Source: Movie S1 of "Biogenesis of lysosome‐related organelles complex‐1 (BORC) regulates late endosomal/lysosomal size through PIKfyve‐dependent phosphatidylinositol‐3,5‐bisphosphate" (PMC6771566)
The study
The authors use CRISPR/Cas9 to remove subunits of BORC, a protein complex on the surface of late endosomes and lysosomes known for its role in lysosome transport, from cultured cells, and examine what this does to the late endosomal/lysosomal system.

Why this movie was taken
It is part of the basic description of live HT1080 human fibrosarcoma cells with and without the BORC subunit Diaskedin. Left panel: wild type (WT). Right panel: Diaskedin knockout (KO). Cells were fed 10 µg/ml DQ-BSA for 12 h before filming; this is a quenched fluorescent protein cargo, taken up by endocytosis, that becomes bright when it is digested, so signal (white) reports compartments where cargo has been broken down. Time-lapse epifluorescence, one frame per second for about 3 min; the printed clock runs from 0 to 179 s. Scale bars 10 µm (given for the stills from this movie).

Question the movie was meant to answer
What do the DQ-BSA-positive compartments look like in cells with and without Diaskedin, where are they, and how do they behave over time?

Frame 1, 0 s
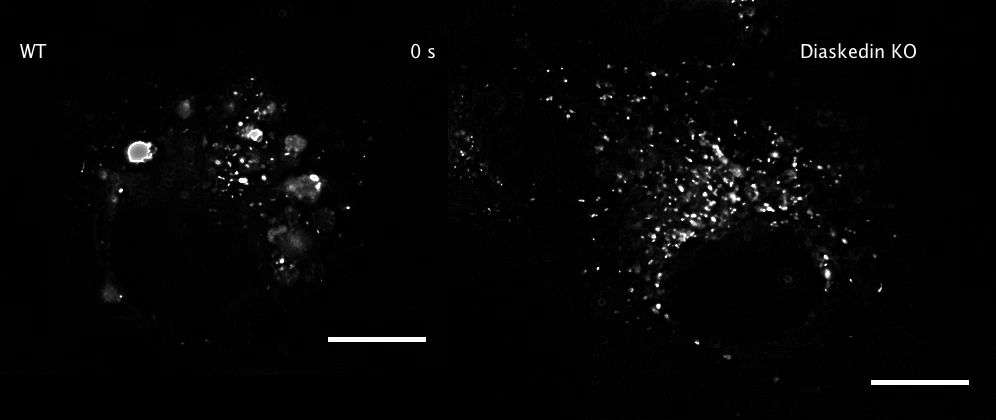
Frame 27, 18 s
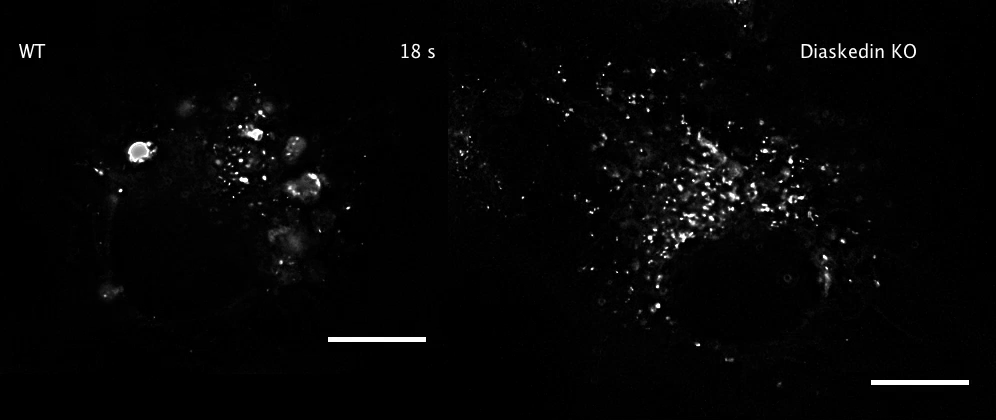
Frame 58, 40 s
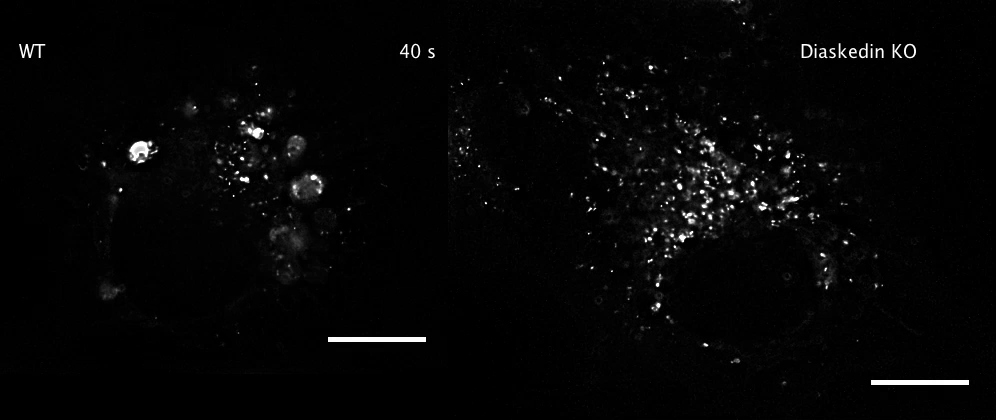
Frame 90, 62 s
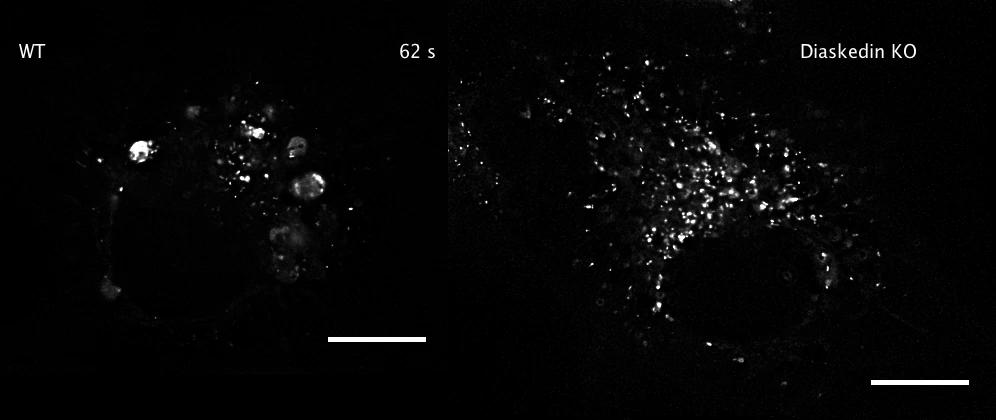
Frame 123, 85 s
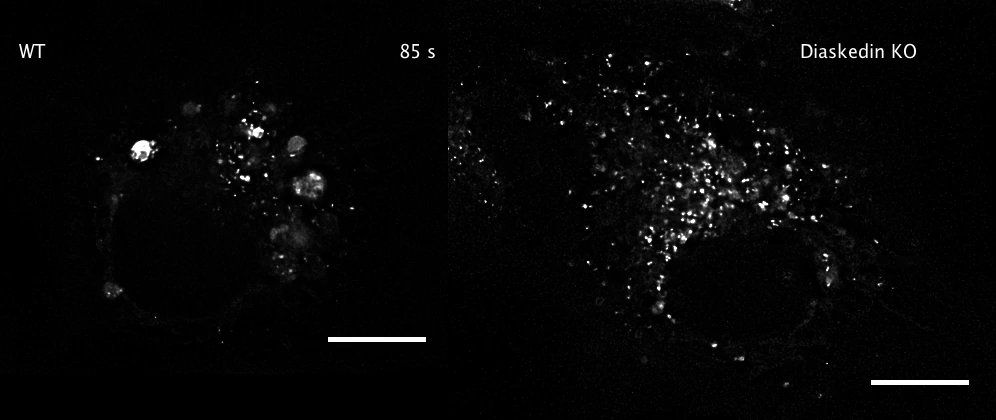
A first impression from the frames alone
Bright puncta reshuffle on swollen bodies for three minutes without blending into the lumen. Seen: puncta regroup within seconds (margin at about 40 s, arc at about 62 s, across the face at about 85 s, compact cluster or hook at 176-179 s) while the host bodies barely move and the puncta stay distinct. Known: soluble digested peptides should even out in a fluid lumen within seconds. Inference: the fluorescent product may be held in dense aggregates or on intralumenal vesicles that tumble, or small lysosomes may roam the outer membrane without fusing. Either would mean digestion products are not freely mixed in swollen late endosomes or lysosomes.

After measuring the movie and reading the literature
Bright specks jostle inside swollen lysosomes without dispersing
In three of five swollen digestive compartments measured in one normal cell, bright specks shift from second to second within an almost fixed outline while the patchiness lasts three minutes, most simply because such compartments contain moving internal membranes and vesicles, although this location was not tested directly.

What is missing comes first: no membrane marker, z-stack, FRAP or second DQ-BSA cell with swollen bodies exists here, so where the puncta lie and whether they exchange with the lumen are untested.

Wild-type HT1080 cells carry swollen late endosomes. In Movie S1 bright DQ-BSA puncta rearrange within seconds in 3 of 5 swollen bodies measured in one cell: clearly in two, weakly in a dim third. A crescent nearby is static and a diffuse body slow.

After removing repeats (180 distinct images), the best body, about 3 µm across, moves only a few pixels. Its fine pattern correlates 0.67 after 1 s and 0.37 after 20 s, against 0.97 and 0.88 in the crescent and 0.28 and 0.07 in nuclear noise. Pixel CV stays at 0.47 early and 0.50 late. Two corrections to the reader: the main bright patch stays upper-right in 34 of 36 samples and only creeps inward late, so smaller puncta do the fast moving; and individual puncta cannot be followed at one frame per second, so persistence describes the population.

The likeliest location is inside (about 65%, two clear bodies). Puncta stop sharply at the outline in 2 of 3 bodies. A dark void lies within the glow of the upper body, though it could be a cleft between touching bodies. The paper's micrographs show enlarged wild-type endosomes packed with ringed internal bodies, and its tomogram shows internal vesicles after inhibitor washout. Small wild-type puncta nearby hardly move (94% against 56% after 1 s), although thresholds differed. Evidence against: one knockout region without swollen bodies also changes fast (0.40 at 1 s), halo spots occur in 115 of 180 frames, and the bright body has more spots near its rim. Docked outer lysosomes remain possible (about 20%).

The reader's inference that digestion products are not freely mixed is not shown. Membrane-bound dye or aggregate beside a well-mixed soluble pool would look the same, and a diffuse glow is present. LysoTracker diffuses at about 3.6 µm²/s in HeLa lysosomes. Unreliable display scaling prevents intensity accounting.

The source paper shows puncta in its still and internal bodies by electron microscopy, without discussing motion in the passages read. The nearest known work, PMC5026700, already shows multilamellar, heterogeneous active endolysosomes that digest DQ-BSA. What is left is a live view of that heterogeneity in three bodies of one cell.

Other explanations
1. Small lysosomes on or docked to the outer membrane: about 20%. For: more spots near the bright body's rim (14.2 at r 10-12 px against 7.4 at 6-8 px); halo spots in 115 of 180 frames; persistent rim patch. Against: nearby small WT puncta hardly move; voids unexplained unless a cleft.
2. Focus or z-motion: about 7% alone, and likely contributes to appearance and disappearance. Against whole-cell focus change: the crescent correlates 0.94 at 5 s. Local rotation of a body is not excluded.
3. Noise, compression, sharpening: under 5% for the two clear bodies, about 30% contribution in the low body (0.41 at 1 s against nuclear 0.28). Methods state deconvolution only for STED; dark surrounds nevertheless suggest filtering, which could deepen voids.
4. Soluble product truly poorly mixed (gel or partition): about 5%, no direct evidence.

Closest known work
Nearest: PMC5026700 (opened, keyword passages): correlative microscopy shows hydrolase-active endolysosomes of NRK cells with multilamellar internal membranes, vesicles and dense content, and DQ-BSA digested there. Same: heterogeneous content in active compartments. Differs: no time-course inside single swollen organelles in those passages. Left as new: only the second-by-second movement of DQ-BSA puncta in 3 swollen bodies of one HT1080 cell.
PMC6771566 (source, opened): same compartments, internal bodies by EM.
PMC9323805 (opened, passages): LysoTracker D about 3.6 µm²/s, lumen about 73 cP in HeLa lysosomes; a fluid lumen, no puncta.
PMC7004041, PMC1952175, PMC8445322, PMC4160200, all opened as passages: internal vesicles or back-fusion, no motion of DQ-BSA puncta found.

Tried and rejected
Drift, repeated frames and display changes as the cause: rejected by the static crescent under the same display. Pure noise: rejected for two bodies, not fully for the third. Single-particle tracking: median linked step 0.14 µm but 44% of bright-body spots have no neighbour within 0.2 µm after 1 s, so no diffusion coefficient is given. Automatic outline of the low body merged with neighbours, so fixed coordinates were used. Constant saturated count as proof of rescaling: withdrawn, since it includes the scale bars. Ten searches found no paper plainly describing DQ-BSA puncta moving inside a swollen lysosome; several queries matched poorly. One id tried was not in the open collection.

